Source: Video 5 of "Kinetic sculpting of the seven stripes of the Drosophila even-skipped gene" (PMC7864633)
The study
The authors film transcription of the patterning gene even-skipped (eve) in living Drosophila melanogaster embryos, nucleus by nucleus, to ask how transcriptional bursting varies over space and time.

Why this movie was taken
It is one of 11 individual datasets used for the analysis. The embryo carries, from the father, an eve BAC with all its enhancers, in which the coding region is replaced by 24 MS2 stem loops and the yellow gene. The mother supplies MCP-GFP (green), which binds the MS2 loops so that nascent transcripts at the transgene appear as puncta, and histone-RFP (red), which marks nuclei. No other treatment. Single panel: maximum projection of confocal stacks (21 planes, 0.5 µm apart, 63x objective), one stack every 16.8 s, with the field along the anterior-posterior axis, about 203 by 51 µm. Printed clock: nuclear cycle 14 (nc14), 0.00 to 50.17 min. Scale bar 10 µm. The caption names embryo EVE_D3, but the paper's table lists Video 5 as EVE_D4, so which embryo this is remains unsure.

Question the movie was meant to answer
Where and when is the eve reporter transcribed during nuclear cycle 14, and how does activity in individual nuclei change over time?

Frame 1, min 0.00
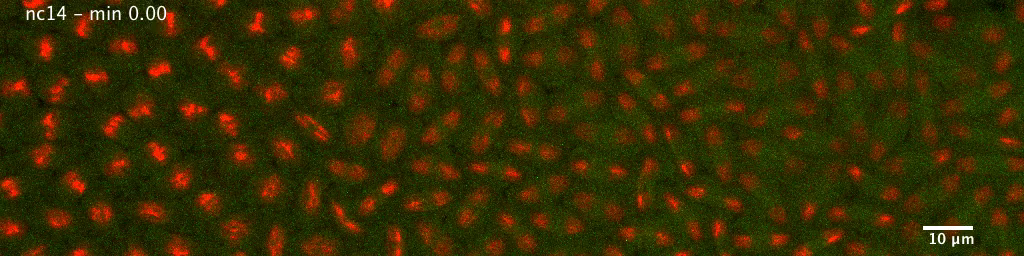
The system is the syncytial blastoderm of a fly embryo: a layer of nuclei sharing one cytoplasm, about to start its long fourteenth cycle. In nc14, eve is known to resolve into seven stripes because separate enhancers read local mixtures of activators (such as Bicoid and Hunchback) and gap repressors (such as Giant, Krüppel and Knirps). Here the paternal eve transgene carries MS2 loops. Maternal MCP-GFP binds those loops on RNA still attached to the gene, so a punctum reports polymerases now transcribing in that nucleus, and its fluctuations can reveal bursts.

At this moment the embryo is completing mitosis 13, and not in unison. At one end of the field, histone-RFP marks sparse, compact bars of condensed chromosomes, consistent with metaphase or early anaphase. Further along, nuclei are more crowded, many of them slim or oval and some dimmer, as expected of separating daughters whose chromatin is starting to decondense. The mitotic wave has therefore probably swept toward the still-condensed end, so "minute zero" is not the same cell-cycle age everywhere.

No clear MCP-GFP puncta are visible, only diffuse unbound protein. This fits the known shutdown of transcription in mitosis: polymerases have yet to reload eve.

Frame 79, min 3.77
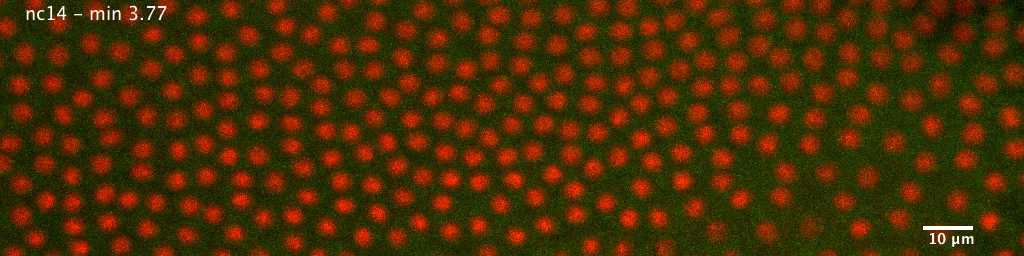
The embryo has finished mitosis 13 and rebuilt a layer of interphase nuclei. The end that lagged went from metaphase-like plates to separating daughter pairs within about half a minute, and to discrete, decondensing daughters by about 1.2 min. This confirms that the mitotic wave was travelling toward that end. Nuclei there are now clearly denser, as expected from one division without cell boundaries.

The daughters then rounded up, and histone-RFP dimmed before recovering, first in the middle and opposite end and last where division was latest. Decondensation spreading the chromatin probably explains the dimming, and nuclear import of histone-RFP may aid recovery, though nuclei moving in depth could also contribute. The even spacing now probably reflects microtubule- and actin-based forces between neighbours.

No convincing MCP-GFP puncta have appeared. Re-formed nuclei are therefore not enough for detectable eve output: polymerases must still load and transcribe the MS2 loops, and activators probably need to re-enter and bind.

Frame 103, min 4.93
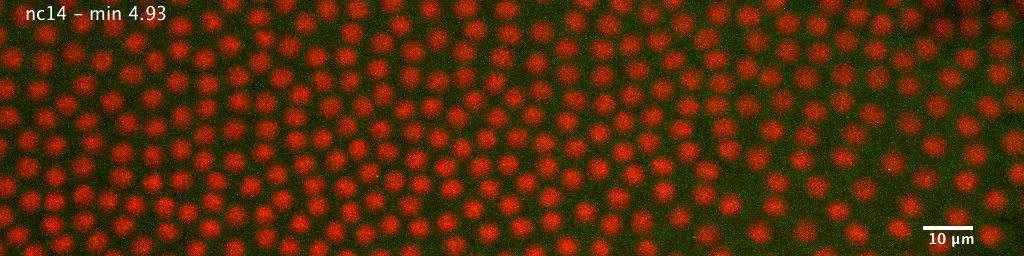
Two nuclei have now probably resumed transcribing eve, far apart along the field. Near the sparser end, which finished mitosis first, an MCP-GFP punctum emerges at one dim nucleus by 4.06 min, peaks around 4.35 and is weaker by 4.93. In the denser half, a second nucleus shows a faint punctum at 4.35 that persists and strengthens by 4.93, when the two are about equally bright. Each stays with its nucleus across consecutive stacks, so they are more convincing than the single-stack specks elsewhere, which could be noise. The rises would report polymerases loading and transcribing the MS2 loops; the first one's fading could mean loading paused and transcripts were released, or that the locus moved out of best focus. Such brief signals cannot establish bursts, and no stripe is detectable.

Meanwhile, nuclei swell and histone-RFP becomes more diffuse, consistent with continued decondensation and nuclear import. The nuclear layer is also flowing, in different directions along its length: nuclei in the denser half and middle move about 4–5 µm along the axis, away from the sparser end, while nuclei at the sparser end move about 4 µm across the axis instead. Cytoplasmic flow after the mitotic wave is a likely cause, as reported in other blastoderm embryos.

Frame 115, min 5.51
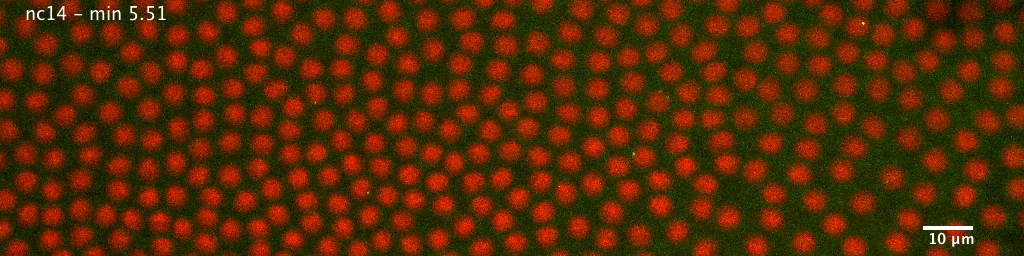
Eve transcription is now restarting in several more scattered nuclei, so the first two puncta were not isolated events. Two new MCP-GFP puncta, one in the middle of the field and one near its sparser end, are faint at 5.22 min and brighter at 5.51. The earlier one in the denser half persists throughout. Each stays with its own nucleus as the layer moves, which argues against noise. The brightening probably reports successive polymerases adding MS2-bearing transcripts. Their separated positions and different onsets suggest that each locus completes promoter activation at its own time. Other specks seen in only one stack remain uncertain.

The first nucleus keeps a weak punctum, so its earlier dimming was not complete shutdown.

Most neighbours show no detectable punctum, and no stripe has formed. Nuclei across the whole field now shift together by about 3 µm across the anterior-posterior axis, the direction in which the sparser end was already moving, so tissue flow or whole-embryo drift could explain this movement.

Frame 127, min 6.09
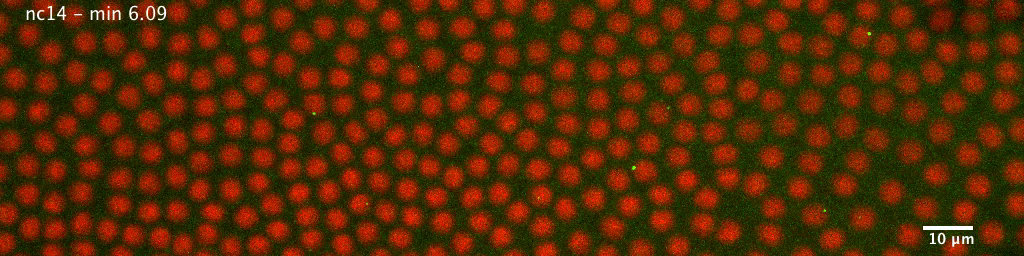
The nuclei that had just restarted eve are now loading polymerases faster than they release finished transcripts. The MCP-GFP puncta in the middle and near the sparser end, both faint at 5.22 min, brighten again at 5.80 and stay strong at 6.09, with the middle one now the brightest. A punctum toward the opposite side of the middle also strengthens over these stacks, while a nearby one stays weak. In related MS2 reporters, a polymerase takes a minute or more to cross the gene, so these rises of under a minute probably reflect polymerases accumulating after a promoter turns on.

Recruitment continues: another nucleus toward the sparser end has a trace at 5.80 and a clear punctum at 6.09. A single-stack speck elsewhere remains uncertain.

Active nuclei are still few, scattered and unequal, which favours independent promoter start times over a synchronous switch. No stripe is visible. The nuclear layer keeps drifting roughly 2 µm, together with its puncta.

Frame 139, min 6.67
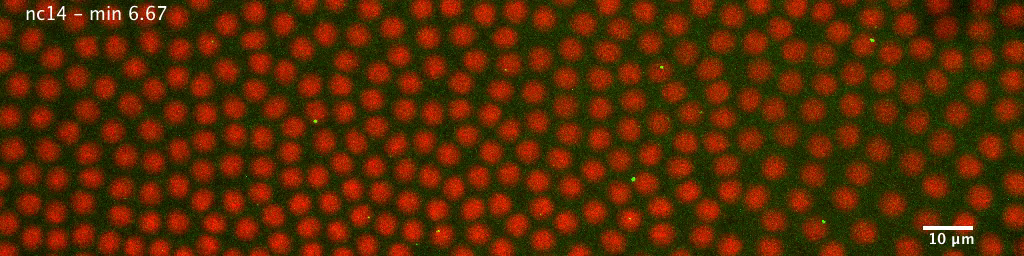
Eve promoters keep switching on one nucleus at a time, so clearly detectable loci rise from about nine to about seventeen, while a few others lose activity. Among the starts, one nucleus between the middle and the sparser end has an MCP-GFP punctum that is faint at 6.38 min and clearly brighter at 6.67, and one on the denser side of the middle is weaker but present in both stacks. A nearby locus goes from a trace to a clear punctum. The three strongest earlier loci stay bright, so polymerases probably still enter about as fast as transcripts leave, while the nucleus recruited last near the sparser end continues to brighten.

Two weak puncta seen at 6.09, both near the middle, are no longer detectable by 6.67. Their promoters may have loaded only a few polymerases, but signals this close to the detection limit could also vanish through small shifts in focus.

Active nuclei remain a small minority without stripe-like grouping, so start times still look locus-specific. The nuclear layer drifts another 2 µm.

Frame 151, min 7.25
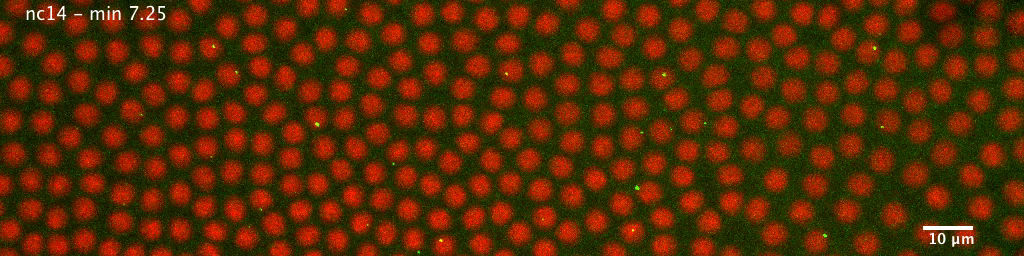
Recruitment of eve promoters is continuing fast and is spreading further into the denser part of the field. Two neighbouring nuclei there now have clear MCP-GFP puncta: one was barely detectable at 6.67 min, and the other first appears faintly at 6.96. Nuclei in the middle and one near the sparser end follow the same course, from faint at 6.96 to clearer at 7.25. About seventeen clear loci have become about twenty-seven.

Earlier loci mostly hold their signal and several weak ones strengthen, so polymerase loading probably matches or exceeds transcript release. None of the strong puncta has switched off.

The sparser end finished mitosis first and had some of the first puncta, whereas the outermost denser end, which divided last, gains its first persistent puncta only now, at about 7 min. Time since division may therefore contribute to onset. It cannot be the whole explanation, because one locus in the denser half was on by 4.35 while most early-dividing nuclei are still silent. Local activator input, chromatin opening and chance in promoter activation probably contribute too.

Most nuclei remain without a detectable punctum, and active ones form no stripe. Drift of the nuclear layer has slowed to about 1–2 µm.

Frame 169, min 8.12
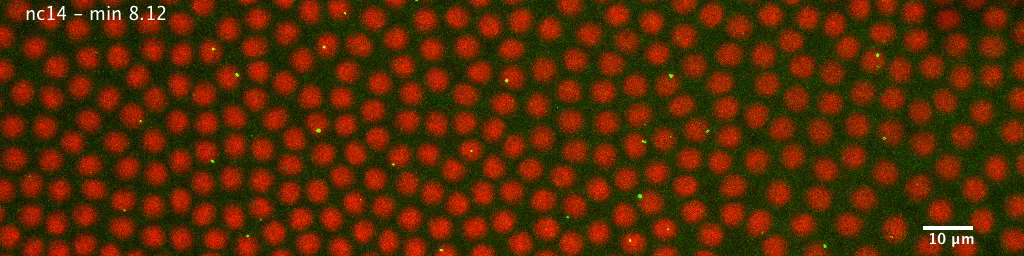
Eve promoters are still switching on one nucleus at a time, with starts spread over both the denser half and the sparser side of the middle. In the denser part, one nucleus shows a faint MCP-GFP punctum at 7.54 min that is clear by 7.83 and holds at 8.12. A second, barely detectable at 7.25, strengthens over the same stacks, and a third goes from a trace to a clear punctum. Such quick rises fit a promoter that opens and then loads several polymerases in succession.

Most established loci, including the brightest near the middle, persist with modest fluctuations, so initiation probably still replaces finished transcripts. Loss occurs too: a few weak puncta fade below detection, and one toward the sparser side dims. Brief, low loading could explain this, as could focus near the detection limit.

Recruitment still clearly outpaces loss. Clear loci rise from about 27 to almost 40, still scattered among silent neighbours, with no stripe. A speck in the middle, seen only at 8.12, needs confirmation.

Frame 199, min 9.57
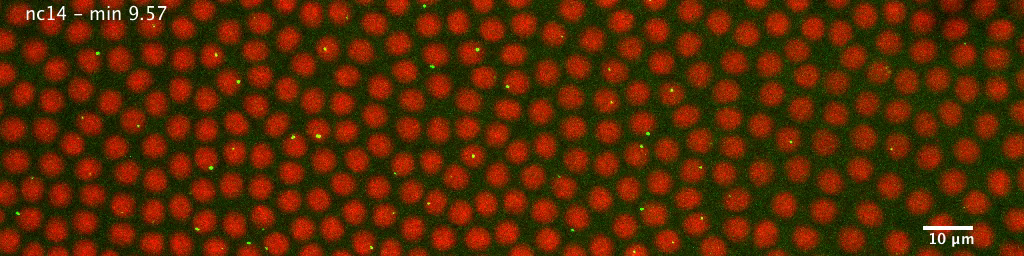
Eve promoters are still switching on much faster than others fall silent, so clear loci rise from almost 40 to just under 60. Most starts are in the denser half and middle. There, several nuclei gain an MCP-GFP punctum that is faint around 8.7–9.0 min and clear by 9.28 or 9.57, including one directly beside an already active neighbour. Such rises over one or two stacks fit successive polymerases filling a newly opened gene.

Output from active loci is not constant. The strongest earlier locus, toward the sparser side, stays on but weakens, and a bright one near that end fades almost to nothing over about a minute. Falling initiation while finished transcripts leave would explain both, though focus may contribute. Near the same end, another locus dims at 9.28 and recovers by 9.57, too brief to call a burst.

The sparsest end remains mostly silent. Activity elsewhere is broad and patchy, without stripes, consistent with the diffuse early eve expression known to precede gap-repressor refinement.

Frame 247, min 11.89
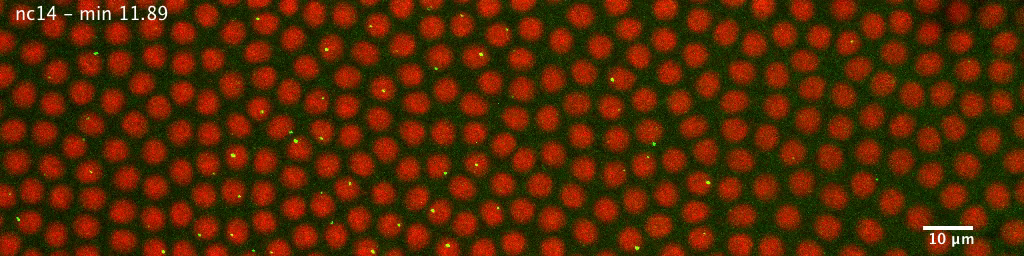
Eve output is now turning over more than spreading: starts only slightly exceed stops, so about 60 loci remain detectable. Near the sparsest end, one nucleus loses its MCP-GFP punctum between 9.57 and 10.73 min, while a nucleus nearby gains one at 10.73 that is bright by 11.02 and persists. Similar surroundings with opposite changes suggest that each promoter switches largely independently. Loss within about a minute fits initiation stopping while polymerases already on the gene finish.

Elsewhere, two loci between the middle and the sparser end strengthen and stay bright, as does one in the denser half. One long-lived bright locus weakens, and another, on the sparser side, persists until 11.31 but is undetectable at 11.89.

On the sparser side the number of active loci falls while it rises in the middle, leaving activity concentrated in the middle and denser half. This could be early regional repression or weaker activation, but it is not a stripe, and fluctuating promoters alone might produce it.

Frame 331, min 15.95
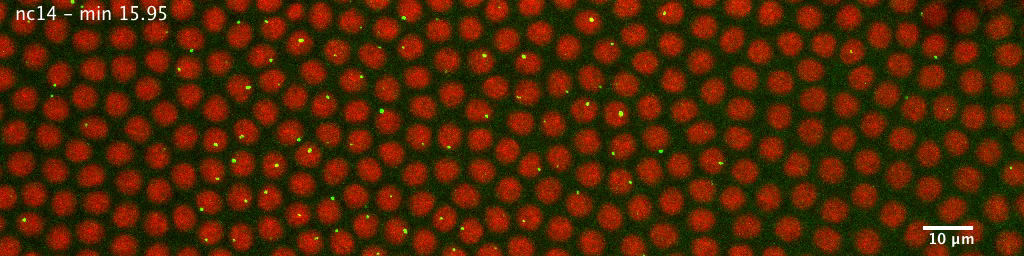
Eve recruitment has resumed: the plateau near 60 active loci gives way to roughly 90. Little net gain occurs through 13.05 min, then many MCP-GFP puncta appear by 13.92, and activity stays high through 15.95. That persistence argues against a passing focus change. Shared inputs, such as rising activator occupancy or more accessible enhancers, probably raise each promoter's chance of firing, although individual timing remains uneven.

Loci still turn over. Toward the sparser side, a locus that had been strong since about 9 min fades below detection by 13.05, stays silent until about 13.6 and is bright again from 14.21, so one promoter can pause and reinitiate. Nearby, a strong punctum weakens after about 13.3 and is gone by 14.50, as one appears in an adjacent nucleus.

Active nuclei now form a broad domain from the denser half through the middle, with many active neighbours and quieter nuclei at both ends. At the sparsest end, faint puncta come and go and a few loci are clear by 15.95. Local activators and repressors probably shape this bias, but silent nuclei remain interspersed and no stripe is resolved.

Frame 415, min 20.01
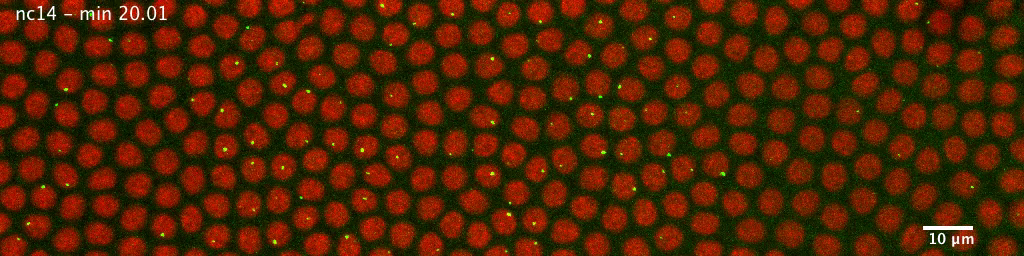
Eve output now changes more by turnover than by recruitment: clear loci rise only from about 90 to just under 100, but which nuclei supply them keeps changing. The quiet outer part of the denser half shows this clearly. Two adjacent nuclei hold an MCP-GFP punctum in every stack examined, so their promoters probably keep reloading polymerases. Nearby, one nucleus loses its signal by 16.53 min. Another gains one at 17.11, stays bright through 18.56 and fades by 20.01, while a third is faint by 17.69, peaks around 18.85–19.7 and then weakens. These rises and falls over two to three minutes look burst-like: a spell of initiation, then release of finished transcripts. Because neighbours with similar inputs differ so much, promoter switching in each nucleus probably adds strong randomness.

Across the field, the sparser end remains quiet, although a few loci have started there by 20.01. Active loci may be gathering into two loose bands, one in the denser half and one just past the middle, with thinner activity between. Early repression there is a possible cause, but the bands are not yet stripes.

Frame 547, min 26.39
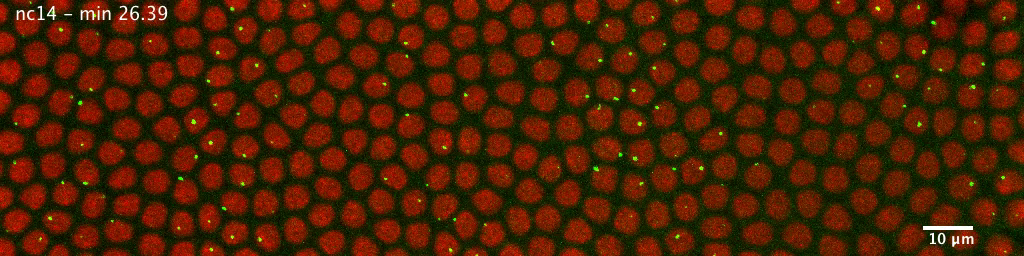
Eve transcription is being redistributed into separate groups, with a new active region switching on at the sparser end while activity between the earlier bands thins. From about 20 min, nuclei at that quiet end gain MCP-GFP puncta a few at a time, rising from about 12 to about 26 by 26.39. The zone between them and the band just past the middle stays almost empty. The outermost denser end fills in too, roughly doubling its active loci, while the broad domain inward of it empties on both sides of a narrower group and leaves a sparse cluster near the middle. By 24.65–26.39 active nuclei therefore already cluster around five positions, three of them in what had been one broad domain from the denser end to the middle. Separate enhancers are probably gaining activator input in some places while gap repressors silence eve between them, but the borders remain ragged.

Individual loci still fluctuate within these regions. Among three neighbours near the denser end, one locus stays on throughout, another strengthens after 24.07, and the third appears by 23.20, peaks around 25.23 and fades. Nearby, a locus switches on at 20.88 and is gone by 25.23, a burst-like episode of about four minutes.

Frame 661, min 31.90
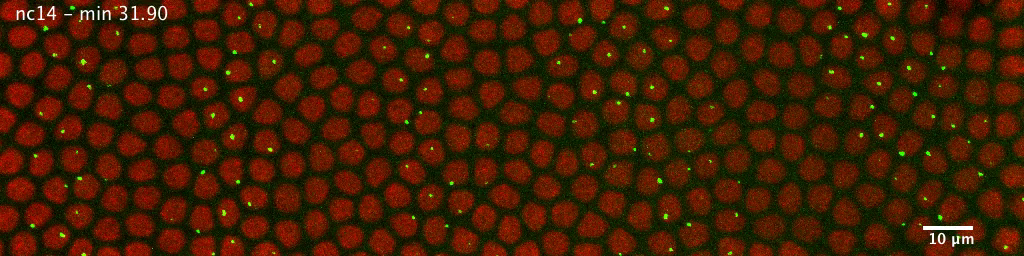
Eve transcription is sharpening into stripes. MCP-GFP puncta group into five ragged bands across the field, with mostly silent nuclei between them, and the gaps are cleaner than at 26.39. Toward the sparser end, active loci rise from about 26 to 37 and spread inward. Separate stripe enhancers are probably driving the bands, while gap repressors keep eve off between them.

Near the denser end, opposite switching by neighbours moves a border. Three loci on the side facing the middle weaken after about 28–29 min; two become undetectable and one remains only a trace. Meanwhile, three nearby nuclei farther out start by 28–29 min and stay on. Over the same minutes, nuclei here slide about 4 µm toward the middle while the band itself hardly moves, so nuclei leaving on one side fall silent as others take their place. In the next band, too, the nuclei that stop lie mainly on the side facing the middle. These losses take two to three minutes, consistent with initiation falling as finished transcripts leave. Changing local repression is a likely cause, although random bursting could also contribute.

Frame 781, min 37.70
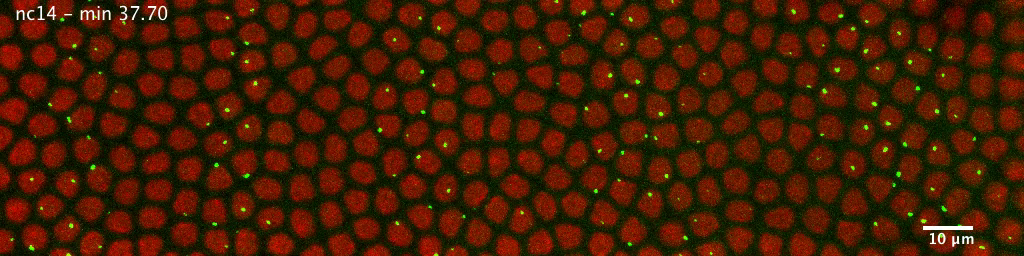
The eve pattern is now being maintained while its members change: the five bands stay nearly in place in the field, but nuclei in the denser half slide about 2–3 µm toward the middle through them. Quiet nuclei still separate the bands, and the one nearest the sparser end grows from about 37 to 42 active loci. In four of the five bands, nuclei that start lie on average nearer the denser end than nuclei that stop. That asymmetry suggests borders shifting relative to the nuclei, on top of random promoter switching. In other fly blastoderms, nuclei flow toward the middle while expression borders shift anteriorly relative to them (PMC1794437). Enhancer inputs probably set where a promoter may fire, and bursting sets when.

The band at the denser end shows the switching. Two nuclei keep an MCP-GFP punctum throughout. Another starts by 32.77 min, stays strong from 34.80 to 36.54, then weakens. Its neighbour, bright at first, fades from 34.80, is barely detectable at 36.54 and returns by 37.70, suggesting reinitiation rather than lasting silencing, though focus could contribute.

Not every change fits a moving border. A silent nucleus on the side facing the middle gains a punctum by 34.80 that fades by 37.70, while an outer locus shuts off, so chance switching persists there.

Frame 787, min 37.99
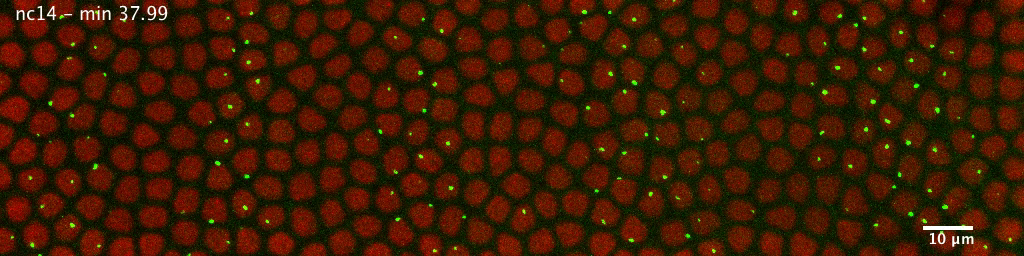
The stripes hold steady over this single 17-second step, with the same five bands separated by mostly silent nuclei. In the band nearest the sparser end, almost every active nucleus keeps its MCP-GFP punctum at similar strength. One locus toward the outer side dims, but a single stack cannot separate falling initiation from a shift in focus.

This short-term stability is expected because a punctum sums many polymerases along the gene, so even an abrupt stop in initiation should take longer than one stack to empty it. The nuclei just beyond this band stay silent in both frames, although active nuclei lie directly beside them. The local mix of activators and repressors probably keeps their promoters off, but a pause between bursts could look the same over so short a time.

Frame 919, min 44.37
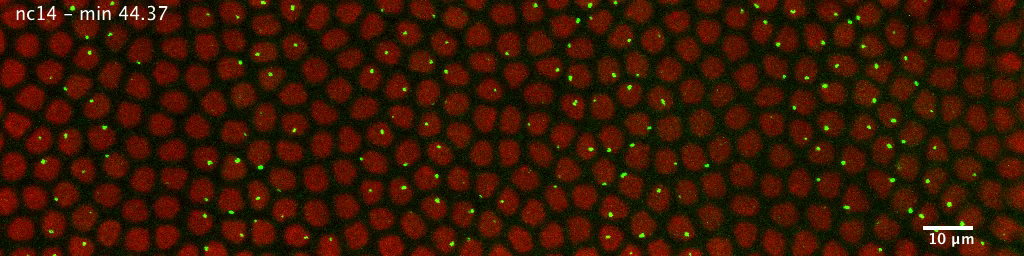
Eve output is renewed within five bands by both promoter switching and a directional handover between nuclei. At the denser end, three nuclei in one cluster keep an MCP-GFP punctum at each time examined. Two weakly active neighbours strengthen in turn, one by 40.02 min and the other by 41.18, and both stay on. A previously silent nucleus beside them starts by 43.21. Meanwhile, a locus on the side facing the middle fades to a trace by 40.02 and barely registers later. Another nearby falls to a trace by about 40.3, is silent from about 41.2 to 43.5 and is bright again by 44.37, a pause followed by reinitiation.

The gradual strengthening of weak signals fits promoters raising their initiation rate, and the losses fit initiation stopping as polymerases finish. Across the field starts outnumber stops, and active loci rise from about 150 to 166. In four of the five bands, starts lie nearer the denser end and stops nearer the opposite side, which random switching alone would not produce. The permissive zones are therefore probably shifting relative to the nuclei. Between the bands most nuclei stay silent, so gap repression probably persists there.

Nuclei at the denser end drift about 3 µm toward the middle and 2 µm across the axis, less so elsewhere. Puncta move with their nuclei, so this alone does not create new activity.

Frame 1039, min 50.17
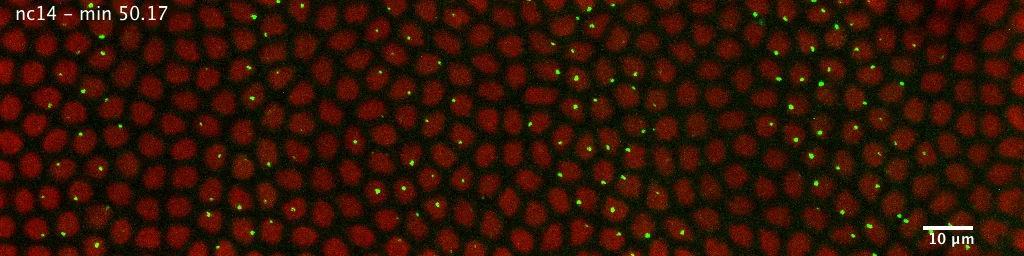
Bursting keeps renewing the stripes as the movie ends: the same five bands remain, while individual eve promoters stop, start and restart within them. Stops now outnumber starts, and detectable loci fall from about 166 to 147. Output may be starting to decline, though MCP-GFP bleaching could hide weak loci. At the denser end, two neighbouring loci stay strongly on. A third falls from bright to a trace by 47.27 min, is undetectable at 48.14, returns at 49.01 and is bright again by 50.17, another clear case of one promoter pausing and reinitiating. Nearby, an outer locus fades away by 47.27, while another nucleus, silent at first, is active by 48.14 and stays on. On the side facing the middle, a weak punctum lasts only about three minutes.

Such opposite changes among neighbours favour promoter switching here, although in the two bands toward the sparser end losses still fall mainly on the side away from the middle, as expected if borders keep shifting. Most nuclei between bands remain silent, so gap repression probably still contributes, perhaps alongside eve autoregulation, known to maintain stripes late in nc14.

Nuclei at the denser end move about 3 µm toward the middle, and those at the sparser end now move about 2 µm the opposite way. This fits the known pre-gastrulation flow of nuclei toward the middle of the embryo (PMC1794437).

